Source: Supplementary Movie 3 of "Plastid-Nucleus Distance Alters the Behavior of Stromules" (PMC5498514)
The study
The authors use still images and time-lapse movies of the upper epidermis of Arabidopsis thaliana rosette leaves to examine how plastids and their stromules (thin stroma-filled tubules extending from the plastid body) relate to the nucleus across the whole cell.

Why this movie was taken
Still images cannot show how stromules arise or change, so living, unchallenged leaf tissue was filmed. The plants are wild type transformed with a double marker: FNRtp:eGFP (green) labels the plastid stroma, including stromules, and H2B:mCherry (red) labels the nucleus. Blue is chlorophyll fluorescence; larger, round blue bodies are plastids of the underlying mesophyll. Bright green bodies are epidermal plastids. Each frame is a maximum projection of a confocal z-stack, so overlapping signals may lie at different depths. Single panel, 35 frames, 3 min apart; printed clock in h:min, 00:00 to 01:42. Scale bar 5 µm.

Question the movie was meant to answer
How do the positions of the nucleus and nearby plastids change over time, and how, if at all, do stromule presence, length and direction relate to those changes?

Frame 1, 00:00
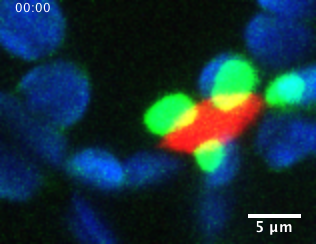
An epidermal cell of a living, unchallenged Arabidopsis leaf holds a small cluster of plastids around its nucleus. In such cells a large central vacuole typically presses the cytoplasm into a thin layer and strands, where actin and myosin move the nucleus and plastids. Plastids can also extend stromules, flexible envelope-bound tubules filled with stroma. From other work, stromules can follow microtubules and anchor to actin, and perinuclear clustering increases during immune responses. Whether stromules pull plastids to the nucleus, or form when a moving nucleus or cytoplasm stretches plastids, is what filming can help separate.

At the start, the H2B-marked nucleus is elongated, about 10 µm long, probably flattened within thin cytoplasm. Three plastids filled with FNR-targeted eGFP overlap its edges, two on one flank and a smaller one on the other, and a fourth sits just off one tip. The overlap fits close association, but a projection cannot prove contact. All four bodies are rounded and none shows a resolvable stromule, so this cluster exists now without visible tubules; earlier ones cannot be excluded. The surrounding chlorophyll-rich bodies are mostly mesophyll chloroplasts in the layer below, useful as landmarks. Among them, away from the nucleus, no distinct epidermal plastid or stromule is evident.

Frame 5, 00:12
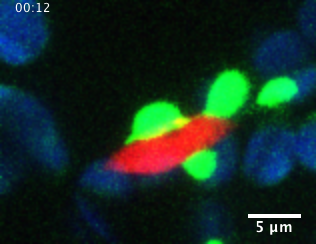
The nucleus has started to travel through the cell, sliding past its plastids more than carrying them along. It barely moves for the first 6 minutes, then shifts lengthwise. By 00:12 its centre lies nearly 5 µm from where it began, and the H2B-marked body has lengthened from 10–11 to about 12 µm. The mesophyll landmarks drift the same way by only 1–2 µm, so most of this motion is real. Actin–myosin probably drives it, as known from other work on plant nuclei.

The plastids lag. The one near the trailing tip is left behind across a widening gap, while its larger neighbour elongates and now only meets the nuclear edge. The plastid on the forward part of that flank flattens against the nucleus and grows short points along it, the rear one nearly meeting the larger neighbour. These are beaks, not clear stromules, and could reflect tethering or squeezing within thin cytoplasm. With no visible stromule leading the nucleus, its movement here does not appear to need stromule pulling. Another plastid enters the edge of view.

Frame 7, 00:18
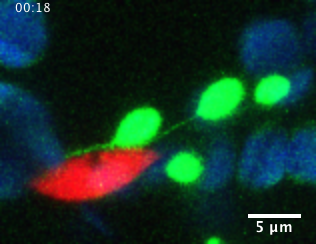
The nucleus makes its fastest move so far, and stromules appear on all three plastids it is leaving. The nucleus advances about 6 µm between 00:12 and 00:15, then only about 1 µm more by 00:18, part of it tissue drift.

The flank plastid follows by only about 2 µm. Its forward beak is now a stromule 4–5 µm long, running along the nuclear edge in the direction of travel. A thinner thread, faint at 00:15 and clearer at 00:18, spans the gap between this plastid and the one left behind. Which plastid it comes from, and whether it touches the nucleus, is unresolved.

The forward stromule stops short of the leading nuclear tip, so it does not look like a tow rope. Probably its tip stayed attached to the nucleus or nearby cytoskeleton while the plastid body lagged, although motor-driven growth could look similar at 3-min sampling. The small plastid on the opposite flank separates and rounds up, but by 00:18 it too sends a very faint stromule, about 3 µm long, across the gap to the trailing part of the nucleus. All three respond together and none had a clear stromule before the nucleus ran, so departure probably draws stromules out or triggers them.

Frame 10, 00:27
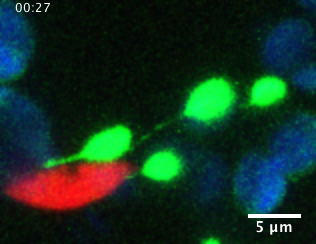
The nucleus slows to a creep and its near plastids now keep up. It advances about 2.7 µm in 9 minutes, roughly 1 µm of that probably tissue drift. The flank plastid moves about 3.4 µm and tapers toward its forward stromule, which thickens slightly and shortens from about 5 to 3.5 µm. Its body is therefore closing on the stromule tip, as expected if an anchored stromule recoils or pulls, although myosin or flowing cytoplasm could also move the body.

The plastid left behind barely moves beyond drift. Its nucleus-facing end sharpens where the thread begins, so the thread is probably its own stromule. The thread lengthens by about 1 µm as the nucleus recedes and becomes faint and patchy, consistent with passive stretching.

The small plastid follows the nucleus by about 2 µm. Its faint stromule persists through these frames, reaching the trailing nuclear tip and at 00:27 looking shorter and firmer at its base. This fits a tether, perhaps through shared cytoskeleton, that holds while the body catches up. The stromule became visible only after the nucleus's fastest move, so there is no sign that it started that movement.

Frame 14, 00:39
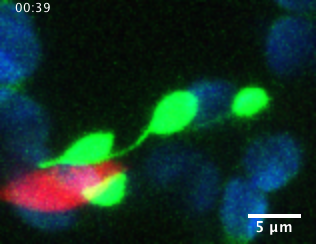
The plastids are now gathering back around a nearly stationary nucleus, with stromules pointing the way. The nuclear trailing end shifts by less than 1 µm, while the small plastid travels about 6 µm and ends partly overlapping it. This plastid's stromule lies across the nucleus by 00:30. Over the next 6 minutes its tip advances only about 1 µm while the body gains nearly 3, and by 00:39 the tubule has shortened from roughly 3.5 µm to a broad beak. This fits a tip held near the nucleus, perhaps on perinuclear actin, though recoil, myosin pulling or streaming could move the body.

The left-behind plastid also advances about 3.5 µm. Its stromule brightens and reaches the flank plastid in projection, so my passive-stretching reading was at best incomplete. By 00:39 it curves, arguing against simple straight tension; it may follow a cytoskeletal or cytoplasmic path. The flank plastid again closes on its forward stromule tip.

The farthest plastid does not join. Its shift of about 2 µm lies within the uneven tissue drift around it, and its distance from the left-behind plastid grows from about 5 to 7 µm. From 00:36 a faint nucleus-side stromule spans part of that widening gap.

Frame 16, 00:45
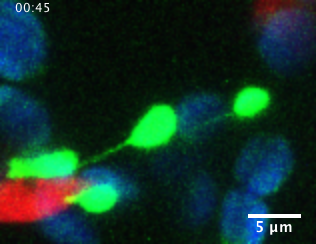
The nucleus sets off again, and this time its nearest neighbour travels with it. Its trailing end advances about 3 µm in 6 minutes, more than the uneven 0.5–1.5 µm tissue drift, while its front leaves the field. The flank plastid keeps pace: its rear end jumps about 3 µm between 00:42 and 00:45. Its forward stromule is still thin at 00:42 but merges into a broad, blunt front by 00:45, beyond the former tip. So a fixed anchor cannot explain this run; shared actomyosin transport or linkage to the nucleus is likelier.

The left-behind plastid follows by about 2.2 µm. Its curved stromule shortens, then straightens to about 5 µm, its tip staying near the flank plastid's rear, as if towed there. The small plastid lags, moving only about 1 µm, and its broad contact narrows into a beak still overlapping the nucleus, suggesting a tether under pull. The farthest plastid stays put although its nucleus-directed stromule is now clearer, so having a stromule does not ensure movement. A second H2B-marked nucleus enters at the opposite edge, probably in another cell.

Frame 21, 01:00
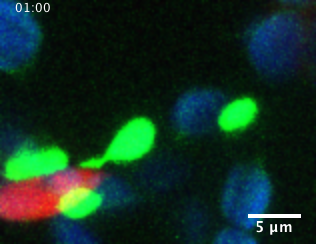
The nucleus stops its run and rocks to and fro, and the plastids close in again. Its trailing end reaches back about 2 µm by 00:51, slips forward by about 2 µm at 00:57, then returns more than 1 µm by 01:00. With its front out of view, reversal and stretching cannot be separated.

The left-behind plastid approaches by about 2.5 µm, mostly after 00:51. Its stromule halves from about 5 to 2.5 µm and thickens, while the tip stays nearly fixed along the nuclear edge. By 01:00 the flank plastid has separated from that tip, so my suggestion that it towed the stromule is weakened; anchorage to the perinuclear cytoskeleton is likelier, since the tip holds its place while the nuclear end rocks. Recoil, with stroma flowing back, could draw the body in, though myosin or streaming could do the same.

The small plastid absorbs its beak and overlaps the nucleus more, partly by its own advance of nearly 2 µm. The farthest plastid's stromule shortens by 00:51 and disappears by 00:57, yet its body hardly moves beyond tissue drift. Retraction without approach suggests this tip was unanchored or let go.

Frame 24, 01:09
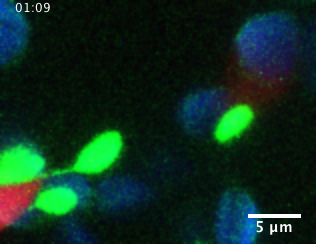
The nucleus withdraws its trailing end again, and stromules stretch before the plastids catch up. The end moves about 6 µm, mostly between 01:00 and 01:06, while nearby mesophyll chloroplasts barely shift. With the front out of view, this could combine travel with shortening of the nuclear tail.

The left-behind plastid hardly moves at first, while its stromule thins and lengthens from about 2.5 to 4 µm. Its tip advances with the retreating nucleus, staying close to both the nuclear edge and the flank plastid's rear. The body then gains about 3 µm, and by 01:09 the tubule has shortened to about 3 µm. This order fits a tip linked to the perinuclear region, with the body following by recoil, myosin or streaming.

The small plastid loses its overlap, bridges the gap with a short extension at 01:06, then tapers against the nuclear edge. The farthest plastid shows no clear stromule and does not follow. The other nucleus, faint and skirting a mesophyll chloroplast, probably belongs to a mesophyll cell.

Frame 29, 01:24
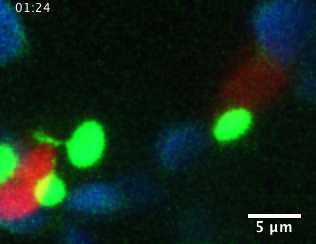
The nucleus reverses, so this time it comes back to its plastids. First its trailing end retreats a further 2–3 µm by 01:15, the flank plastid moving about 1.5 µm with it. The left-behind plastid barely moves while its stromule thins and stretches from roughly 3 to 4–5 µm, consistent with a perinuclear anchor.

Between 01:15 and 01:18 the trailing end surges back at least 4 µm, while the flank plastid returns by only about 0.6 µm. The small plastid, detached at 01:15, regains overlap and rounds up almost in place: the nucleus restored that association, without visible stromule pulling. The left-behind plastid advances nearly 2 µm as its stromule collapses to a beak.

That plastid then reorients its extensions. A short hook points away from the nucleus at 01:18 but is gone by 01:21, when a new stub appears on its side. By 01:24 the old beak is absorbed and the stub has become a 3 µm stromule skirting the nuclear tip. It lengthens with little body or nuclear movement, favouring active extension, probably along cytoskeleton, over simple stretching. The small plastid also puts out a stub of about 1 µm along the nuclear edge at 01:24, so stromules can start while the nucleus is beside them.

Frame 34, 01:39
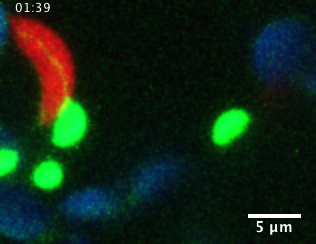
The nucleus swings toward the once left-behind plastid, then departs with its former trailing end in front, against the tissue drift. By 01:27 it has largely come to that plastid, whose body shifts only about 1 µm. At 01:30 the plastid's stromule projects about 1 µm past the new nuclear front. The front advances roughly 4 µm by 01:33, overtaking the tip, then pauses. During the pause the stromule grows from about 4 to 6 µm and again projects about 1 µm past the front, before the front gains about 5 µm more by 01:39.

Twice, then, a stromule precedes nuclear advance along a similar path. Its growth beside a paused nucleus and a still body points to active extension. Pulling is possible, but shared actin tracks fit equally well, since the nucleus overtakes the tip each time. By 01:39 the stromule reaches 8–9 µm across the nucleus while its body barely moves, so the final stretch may be a tip carried by the nucleus.

The flank plastid also extends a thin stromule along the nucleus from 01:30, faint and patchy by 01:39, without the body following. The small plastid shows only a brief stub at 01:30, meets the new rear at 01:33–01:36 and is then left behind.

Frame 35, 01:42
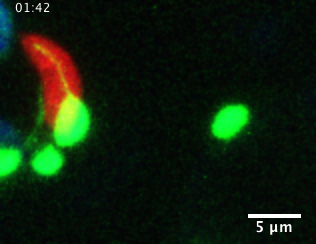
The nucleus eases back and its plastids close in again. Its leading tip retreats about 2 µm and its rear about 1 µm the same way, so the nucleus moves back and perhaps shortens slightly, unless its tip has tilted in depth. Most deeper mesophyll chloroplasts vanish, so the imaged depth probably changed, which makes the plastid's greater overlap with the nucleus weak evidence of approach.

That plastid's body hardly moves, while its stromule shortens from about 8 to 6 µm. The tubule still ends just behind the nuclear tip, supporting a tip linked to the nucleus or perinuclear cytoskeleton. The small plastid moves roughly 1 µm toward the nucleus and forms a short beak facing it. The thread skirting the opposite nuclear edge, probably from the flank plastid, is clear again, and it too lies along the nucleus.

Across the movie, stromule length often follows nuclear movement and their tips favour the perinuclear region, but plastids also gather without visible stromules. Stromules therefore look more like flexible tethers than required tow ropes.

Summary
In this unchallenged epidermal cell, a mobile nucleus and a few plastids repeatedly separate and regroup. Actin–myosin probably powers the movement, though neither was labelled. At 00:00 three rounded plastids overlap the nucleus and a fourth lies nearby, all without resolvable stromules. The nucleus moves off and stretches by 00:12, leaving plastids behind; by 00:15–00:18 all three departing neighbours show stromules toward or along it, the small plastid's very faint. As the nucleus slows (00:18–00:39), these plastids approach and stromules shorten. A second run (00:39–00:45) carries the flank plastid along and draws out the others' extensions. The nucleus then rocks while plastids regroup by 01:00, before renewed withdrawal and stromule stretching by 01:09. At 01:15–01:18 the nucleus returns to its plastids. One plastid then grows a new stromule (01:21–01:24), and the nucleus departs the opposite way, with that stromule lying along it and reaching 8–9 µm at 01:39. By 01:42 the nucleus is crescent-shaped, with three plastids on or near it.

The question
The movie answers this partly. The nucleus usually moves first, nearby plastids follow after a lag, and stromules point toward or run along it (00:18, 00:27, 00:45, 01:42). When the nucleus changed sides, the once left-behind plastid's stromule changed direction too. Length often follows separation: lengthening as the nucleus recedes (00:12–00:18, 01:00–01:06, 01:36–01:39), shortening as bodies close in (00:27–00:39, 00:45–01:00). The farthest plastid moves little beyond tissue drift; it shows a stromule at about 00:36–00:51, loses it without approaching, and shows none clearly afterwards. A companion movie of another cell also shows stromules forming as the nucleus leaves and still pointing at it after it reverses. The link is not obligatory: the small plastid regained overlap without a visible stromule when the nucleus returned (01:15–01:18). Causation stays open: one stromule twice preceded nuclear advance (01:30, 01:36), sampling is 3 min, projections cannot prove contact, and the nuclear front was often outside the field in this single cell.

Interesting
1. One plastid changed where it extends: between 01:18 and 01:24 a hook vanished, a beak was absorbed and a side stub became a 3 µm stromule, with little body movement. At 01:33–01:36 it lengthened again beside a paused nucleus. This suggests active, track-guided growth; I am moderately sure. In *Nicotiana benthamiana*, stromules extend along microtubules and anchor on actin (PMC5815851). Faster imaging with microtubule and actin markers, plus oryzalin or latrunculin, would test it.

2. The long stromule follows the curve of the crescent nucleus (01:39–01:42). It may be anchored to the nuclear envelope, or both may follow one actin bundle. The alignment is clear, the anchorage a guess. Three-dimensional imaging with envelope and actin markers, and laser severing of the stromule, would help.

3. The nucleus departs ahead of its plastids (00:06–00:18). In other Arabidopsis pavement cells, light drives two kinds of nuclear movement: avoidance, which needs attached plastids and phototropin2, and movement parallel to actin bundles, which does not need plastids (PMC4911103). The lag here argues against simple plastid towing and better fits the second kind. Imaging light might itself provoke movement. I am fairly sure of the lag, unsure of the cause; vary illumination, block photosynthesis and film phot2 mutants.

